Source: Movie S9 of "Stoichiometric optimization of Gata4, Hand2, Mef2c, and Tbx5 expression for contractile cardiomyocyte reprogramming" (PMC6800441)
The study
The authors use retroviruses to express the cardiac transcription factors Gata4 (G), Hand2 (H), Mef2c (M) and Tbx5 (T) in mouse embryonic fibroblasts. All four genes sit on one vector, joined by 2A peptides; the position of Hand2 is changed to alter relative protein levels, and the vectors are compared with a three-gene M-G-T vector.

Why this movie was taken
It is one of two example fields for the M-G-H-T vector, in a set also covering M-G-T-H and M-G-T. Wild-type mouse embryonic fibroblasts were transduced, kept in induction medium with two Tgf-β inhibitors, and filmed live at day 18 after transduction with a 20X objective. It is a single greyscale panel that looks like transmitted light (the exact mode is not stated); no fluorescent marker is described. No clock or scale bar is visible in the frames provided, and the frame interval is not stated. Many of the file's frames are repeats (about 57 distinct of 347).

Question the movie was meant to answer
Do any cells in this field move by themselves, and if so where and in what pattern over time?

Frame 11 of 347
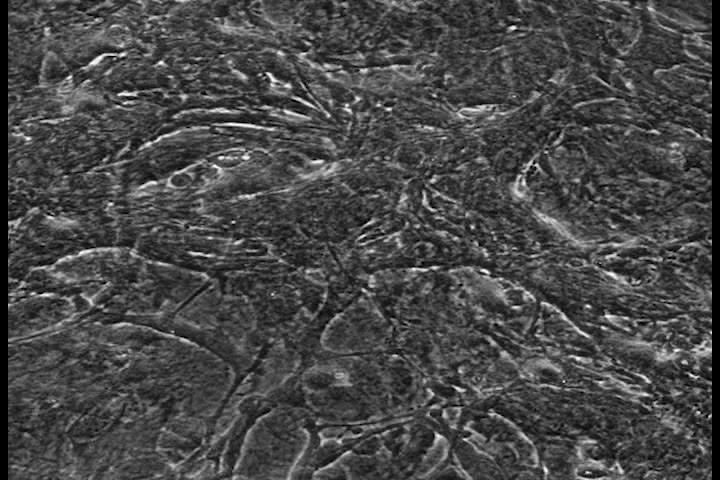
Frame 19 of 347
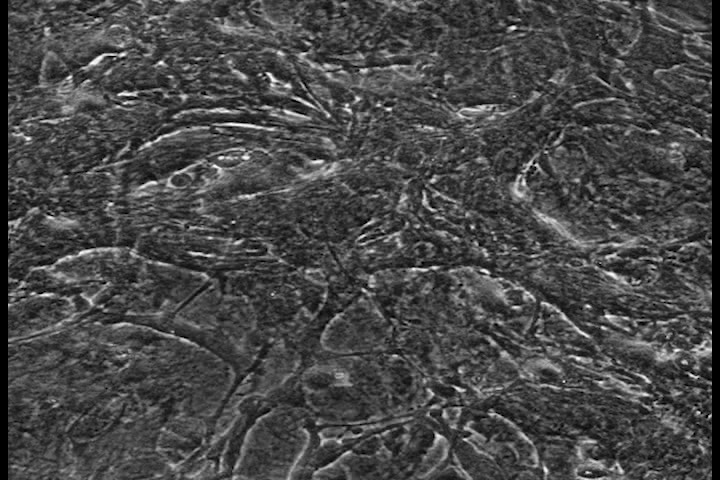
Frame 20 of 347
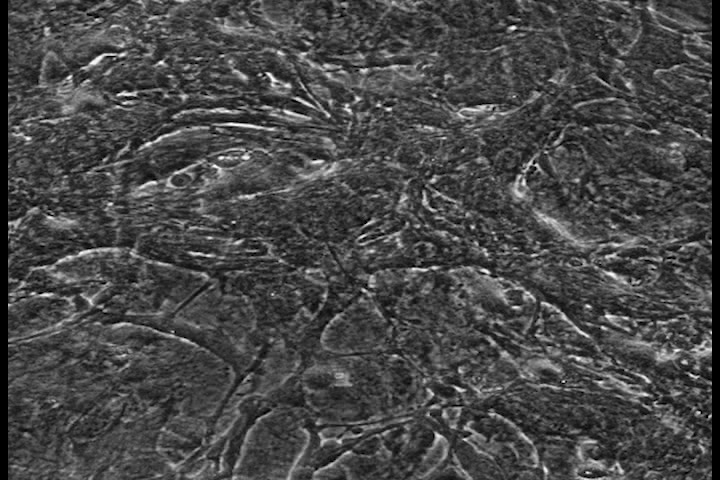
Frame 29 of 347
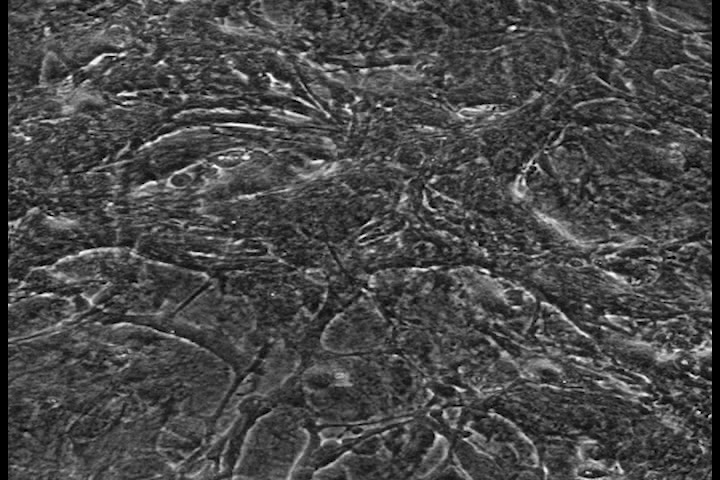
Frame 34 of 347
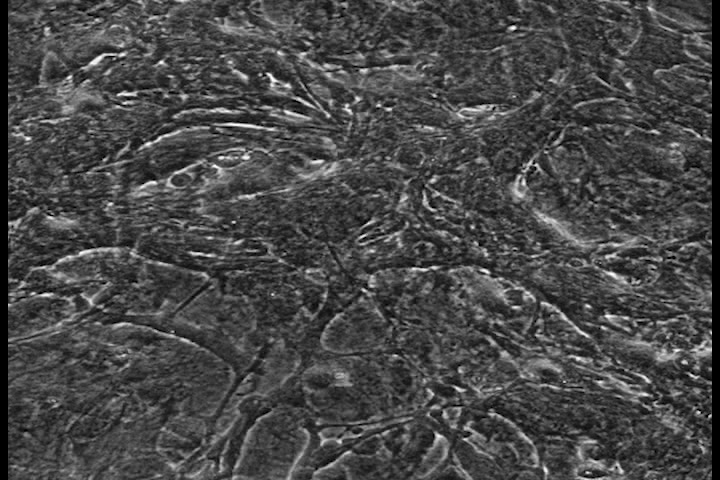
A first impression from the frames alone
A strip of cells shortens from both ends, recoils, and shortens again more weakly. The earlier notes record the two ends of the strip approaching by about 2% at frame 20 and re-lengthening by frame 29. A weaker shortening (about 1%) follows at frame 101, and its far end has moved back at 110. Opposed movement places the force inside the strip, since passive dragging or drift would move both ends the same way. Established knowledge: calcium-driven sarcomere shortening followed by relaxation gives this signature. Inference: at least one weakly contracting cell lies here. The shifts are too small to see in the contact sheets, so a non-muscle twitch or a video-processing effect remains possible.

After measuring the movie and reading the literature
Weakly beating cells in a reprogrammed fibroblast sheet
A strip of reprogrammed fibroblasts pulls in from both sides in one of 13 images and relaxes by the next, and similar small pulls occur elsewhere in the field at other times, as expected in a movie the authors label as beating cells.

The cells in this field were made by driving four heart genes in mouse fibroblasts, and the legend already calls them spontaneously beating. The question was whether one strip, between a hooked bright border and a broad cell's arched border, shortens from both ends, recoils and shortens again more weakly.

What cannot be tested comes first. No calcium signal, sarcomere stain, myosin block or non-beating control exists for this field. The movie holds only 13 different images of unknown spacing, played three times. No rhythm can be established.

The first part of the observation is right. In 1 of 13 images, starting at frame 20, the middle of the strip is pulled inward: the left side moves right by 0.39 px and the right side left by 0.65 px, a 1.6% shortening over 65 px. Noise planted on the strip gives at most 0.32% (52 trials). Separate video lines agree, and planted contractions are recovered. By frame 29 the strip has relaxed. Over 140 px or more the shortening is about 0.3% or less, so a short core pulls on a mostly passive surround.

The second part is not established. At frame 101 an outer pair of points shortens by 0.63%, beyond noise, but an inner pair does not shorten. The same outer pair shortened 0.57% at frame 20, so it is not weaker there, and it also shows 0.3-0.4% in two other images. Passive pulling is likely. A clearer second event, missed by the first reader, is at frame 91, centred about 30 px away. It may be the same cell or a neighbour.

The strip is not special. S9 has 7 convergent events in 6 of 13 images, two of them in a first image that may be partly encoding. S10, S7 and S11 have 20, 45 and 10. In S11 the same sequence appears under two encodings and the motion maps agree almost exactly. With the same vector, calcium flashes are nearly uncorrelated between 14 sites in one movie, and two Titin-labelled patches in another move at different times.

The best explanation is at least one weakly contracting cardiomyocyte-like cell. The inward movement is seen; sarcomeres and calcium as its cause in these cells are inferred. The paper counts beating loci (Figure 3D) but plots no motion in the parts read. Convergence as a mark of active cells, and unsynchronised early centres, are published for iPSC-derived heart cells (PMC5583397).

This is an ordinary result: the movie shows what its legend says.

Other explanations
1. Codec or interlace artefact: about 2% for frame 20. S11 holds the same sequence twice at different contrast and encoding; flow agrees (r 0.97-0.98; 0.998 where motion exceeds 0.4 px; largest difference 0.15 px). For 101 I now put it at about 10%, because the shift lies outside the planted-noise range; the donor noise was quieter than the strip's (4.3 against 5-7 grey levels, scaled by 1.2), which makes that test somewhat lenient.
2. Passive dragging: about 5% for 20, which has its own convergence peak. About 60% for 101 and 110, which show no strong convergence peak in the strip core.
3. Non-muscle actomyosin twitch: about 5%. Fast release and similar foci in beating-cell movies argue against it, but sample spacing is unknown and nothing here excludes it directly.
4. Stage or focus shift: below 1%.
5. One cell beating twice, weaker the second time (first reader's pattern): cannot tell. The centres at 20 and 91 are about 30 px apart, and at 101 the outer-pair shortening is not weaker than at 20.

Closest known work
Nearest: PMC6800441 (source, opened): same movie, declared as beating iCMs. Left as new: only the sub-pixel size and place of one twitch.

PMC5583397 (opened in passages): optical-flow convergence marks contracting centres and separates them from passive deformation; early centres in iPSC-derived cultures are unsynchronised. Same signature and asynchrony; different cell source.

PMC6482135 (opened in passages): same group's earlier paper; GHMT cells counted for calcium oscillation and beating loci, with Titin-eGFP movies. No motion tracking in the passages read.

PMC4579788 (opened in passages): GHMT-transduced MEFs with anti-fibrotic inhibitors; beating cells counted.

PMC5059139 (search only): asynchronous calcium oscillations before the first heartbeat in mouse embryos; a loose parallel.

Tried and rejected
Later passes as repeat beats: rejected, exact copies. Whole-strip shortening of 2%: rejected, 0.1-0.3% over 143-202 px. Frame 101 as noise: my first view, narrowed after the 52-trial null put its outer-pair strain outside noise; the inner pair still shows no shortening. Codec artefact at 20: rejected. A formal non-beating control: none in the movie listing; quiet areas of the same field were used instead. Supplementary figure images: could not be opened. Searches found no paper that tracks strain in GHMT iCM sheets, which is weak evidence of absence.

